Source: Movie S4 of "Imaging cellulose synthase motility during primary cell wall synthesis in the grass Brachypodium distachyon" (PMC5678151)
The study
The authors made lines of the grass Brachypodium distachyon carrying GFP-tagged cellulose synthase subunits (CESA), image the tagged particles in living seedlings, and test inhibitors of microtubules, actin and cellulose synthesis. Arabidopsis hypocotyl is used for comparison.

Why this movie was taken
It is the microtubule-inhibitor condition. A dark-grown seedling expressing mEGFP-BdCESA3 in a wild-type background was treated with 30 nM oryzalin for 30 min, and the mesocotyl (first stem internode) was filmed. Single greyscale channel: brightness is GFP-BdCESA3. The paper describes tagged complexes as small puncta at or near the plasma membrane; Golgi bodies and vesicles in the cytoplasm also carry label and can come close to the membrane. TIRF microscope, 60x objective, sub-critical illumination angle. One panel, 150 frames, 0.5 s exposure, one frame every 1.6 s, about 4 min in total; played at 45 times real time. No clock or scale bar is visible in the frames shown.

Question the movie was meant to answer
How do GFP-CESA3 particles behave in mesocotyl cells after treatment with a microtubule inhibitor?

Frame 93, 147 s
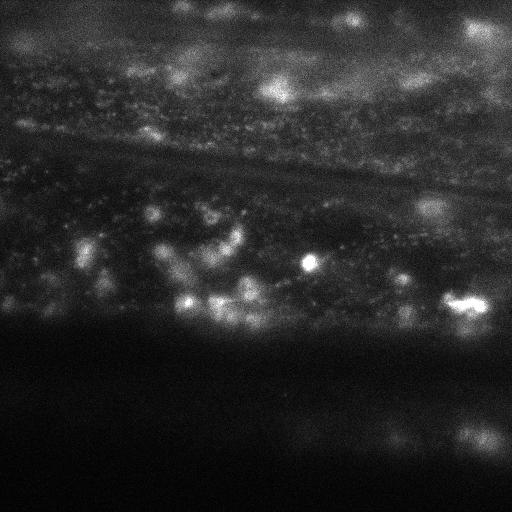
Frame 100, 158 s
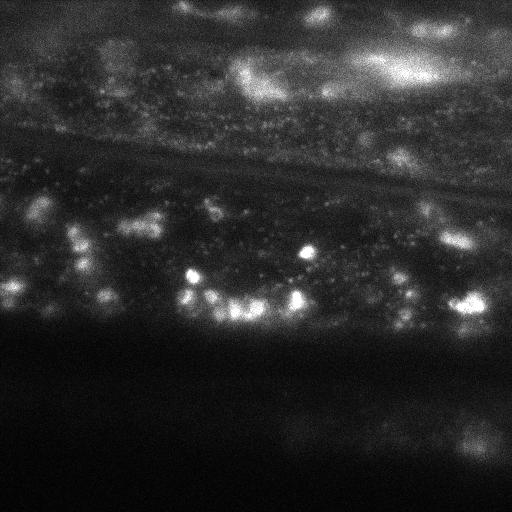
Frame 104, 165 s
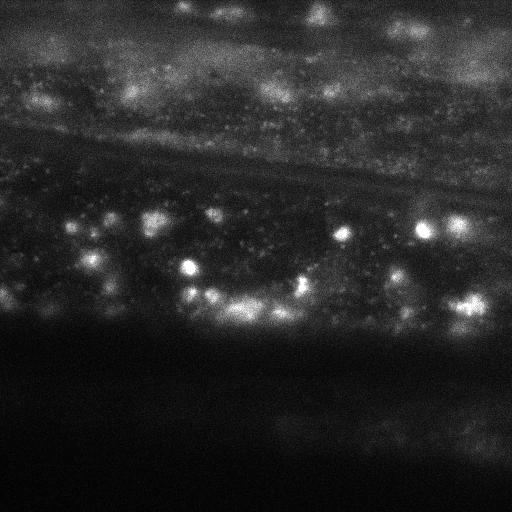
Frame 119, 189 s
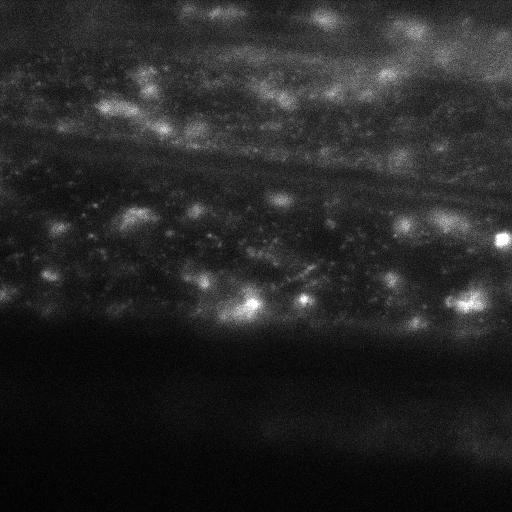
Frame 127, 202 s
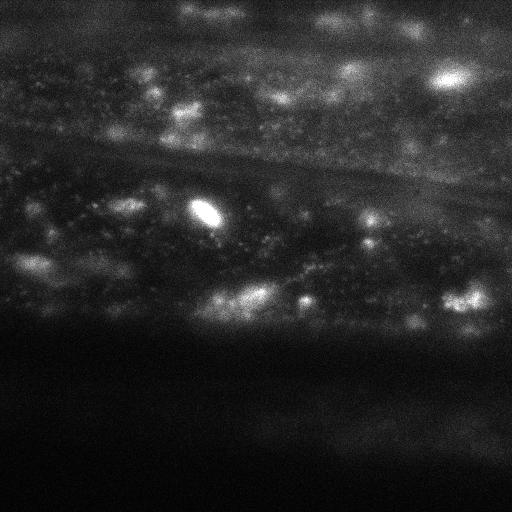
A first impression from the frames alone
A parked compartment leaves a long-lived CESA3 punctum at its stopping place. Seen: a very bright round compartment parks at the inner end of the oblique row from about 142 to 149 s and then moves off. At 155 s a small spot is visible just beneath it. From about 190 to 238 s a sharp punctum sits at nearly that place and hardly shifts, while the rest of the row fades. The pointed extension from the outer-edge cluster also ends there at about 182 s. So one cortical spot coincides with a compartment stop, the tip of an extension and a lasting punctum. Known: in Arabidopsis, paused Golgi and small CESA compartments are linked to delivery and tethering sites on cortical microtubules. Inference: this may be a delivery or tethering site still working 30 min into oryzalin. The notes describe the row and the extension but not this shared fixed point. An older punctum hidden by the bright body's glare is the main alternative.

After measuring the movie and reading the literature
Lasting cellulose-synthase spot predates the parked compartment
A bright, nearly still spot of cellulose synthase seemed to be left behind by a parked organelle in a plant cell, but a spot was already there before the organelle came; it later brightened partly as a neighbouring spot ran into it and partly from an extra source that we could not identify.

What cannot be tested comes first: there is no microtubule marker, no photobleaching and no depth information, so delivery and tethering can only be inferred, and the event is one site in one cell.

The first reader saw a bright CESA3 compartment park on an oblique row of puncta and, afterwards, a lasting punctum there. Both are real. The compartment is beside the site at frames 89-93 and has gone by frame 104; the punctum lasts to frame 150, when it is the brightest small spot in that cell.

The claim that one left the other fails. A spot is visible at (308.3, 268.5) at frames 83-85, before the compartment comes, and at (308.2, 268.9) as it withdraws. The compartment covered a punctum already present.

The spot does not keep its brightness, however. It ends three times brighter, the only one of 66 puncta to gain 2.5-fold or more, while the typical punctum fades to 0.56. Fits separate two contributions. From frames 115-122 to the end, the site rises from 66 to 98 while the sum of site and inner neighbour is constant (114, 113): the neighbour, first 7.8 px away, has closed in and ceased to be a separate peak. Its relative speed, about 240 nm/min, is plausible for two cellulose synthase complexes. That explains roughly half of the gain. The other part goes against my reading: the sum is 77 before the stop and 95-101 soon after it, and known spots injected nearby show no such bias. Some signal was added, by delivery, a later body or a change of depth.

Population tests are mixed. After 85 stops in this cell the median change is lower than at controls (p=0.01), yet 3 of 85, including this one, gained strongly, against 4 of 2125 controls (p=0.0017; 2 of 84 without it, p=0.019). The other two brighten near frames 115-121, 30-45 frames after their stops, so those gains do not follow the stop directly. S1, S5 and S6 show no gain, though those windows could not score the focal event. A random point has a 12% chance of lying within 5 px of some punctum.

The paper does not report it: Fig 4b is a projection and Fig 7 plots speed. Arabidopsis work already shows that insertion continues under oryzalin and that Golgi leave small CesA compartments at microtubules. What remains is an unexplained 1.5-fold gain at one site. Low interest.

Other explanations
1) The stop added new CESA3 to an already occupied site (about 25%). For: net gain in summed signal appears from the first clear frames after departure (1.2-1.3x at 105-114) and is not reproduced by injected spots; 3 of 85 stops in this cell, including this one, end with a late gain >20 DoG units against 4 of 2125 controls (Fisher p=0.0017; 2 of 84 without this event, p=0.019). Against: the other two gains begin about frames 115-121, some 45 and 30 frames after their stops; 2 of 40 stops with a prior punctum doubled against 9 of 608 controls (p=0.14; 1 of 39 without this event, p=0.47); the median change after 85 stops is lower, not higher, than controls (-1.86 vs -0.72, p=0.01). Controls were not matched for row or compartment-rich places.
2) A later vesicle, body or depth change adding signal at about frames 115-126 (about 12%). For: shared timing at three sites; peak of 90/66 at frames 123-126 falling back to 76/46. Against: puncta as a whole do not brighten (median 0.56).
3) A tethering site surviving oryzalin (under 5%, mechanistic form of 1): no marker; microtubule loss in this cell is not shown.
4) Chance coincidence is a component of the best reading: 12% of random points lie within 5 px of a punctum of DoG >=8 (3% at >=15), and there are 162 detected stops.
5) Hot pixel, dirt or drift: rejected; PSF-like width about 1.9 px, slow movement, changing intensity.

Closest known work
PMC8745698 (opened, passages), nearest: single-particle CSC insertion in Arabidopsis; oryzalin (20 µM, 2 h) does not significantly change successful tethering (89% vs 87%), while actin and myosin XI matter. Same: CSC compartments pausing and delivering with microtubules depleted. Differs: verified depletion and many scored insertions; here one pre-existing spot, no marker.
PMC10656550 (opened, passages): Arabidopsis Golgi tails anchored at cortical microtubules rupture to leave small CesA compartments. Same: Golgi-sized body with a small cortical spot. Differs: here no spot is seen to separate.
Crowell 2009 and Gutierrez 2009: seen only as cited in PMC8745698. PMC5678151 (source, opened): grass CESA imaging, no deposition analysis. A search for grass CESA delivery under oryzalin gave nothing closer.
Left as new: at most an unexplained ~1.5x gain at one site in one cell.

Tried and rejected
Single-Gaussian fits failed where two spots lie close. In the two-spot fit the neighbour hits its 313 px bound late; a wider bound gives similar sums (122 and 115) but splits the final spot arbitrarily (62 at the site, neighbour at 312.4), so I rely on sums and unbounded row peaks.
Stop tests: first version timed out. Short window: main p=0.45 (35 stops), S1 p=0.47 (22), S6 a relative decrease, p=0.005 (48). Delayed window: main p=0.12 (59 stops; 3 of 59, 5.1%, gained >8 against 3.1% of controls; 0 of 16 with a prior punctum doubled against 1.2%), S1 (57) and S5 (91) greater loss than controls, p<0.001. None of these scored the focal event. Relaxed version did: 85 stops, 5 (5.9%) gained >8 against 3.8%. Halo in pre windows biases stop medians towards loss.
In the relaxed test the late signal at (94,206) is a spot appearing at about frames 115-122 that was not visible at frame 112, and at (266,238) a weak spot among diffuse signal.
A drift script failed. A 14 px shift from whole-region correlation was not reproduced by chained regional registration.
S2 and S3 were not opened (other organ, species, timing).

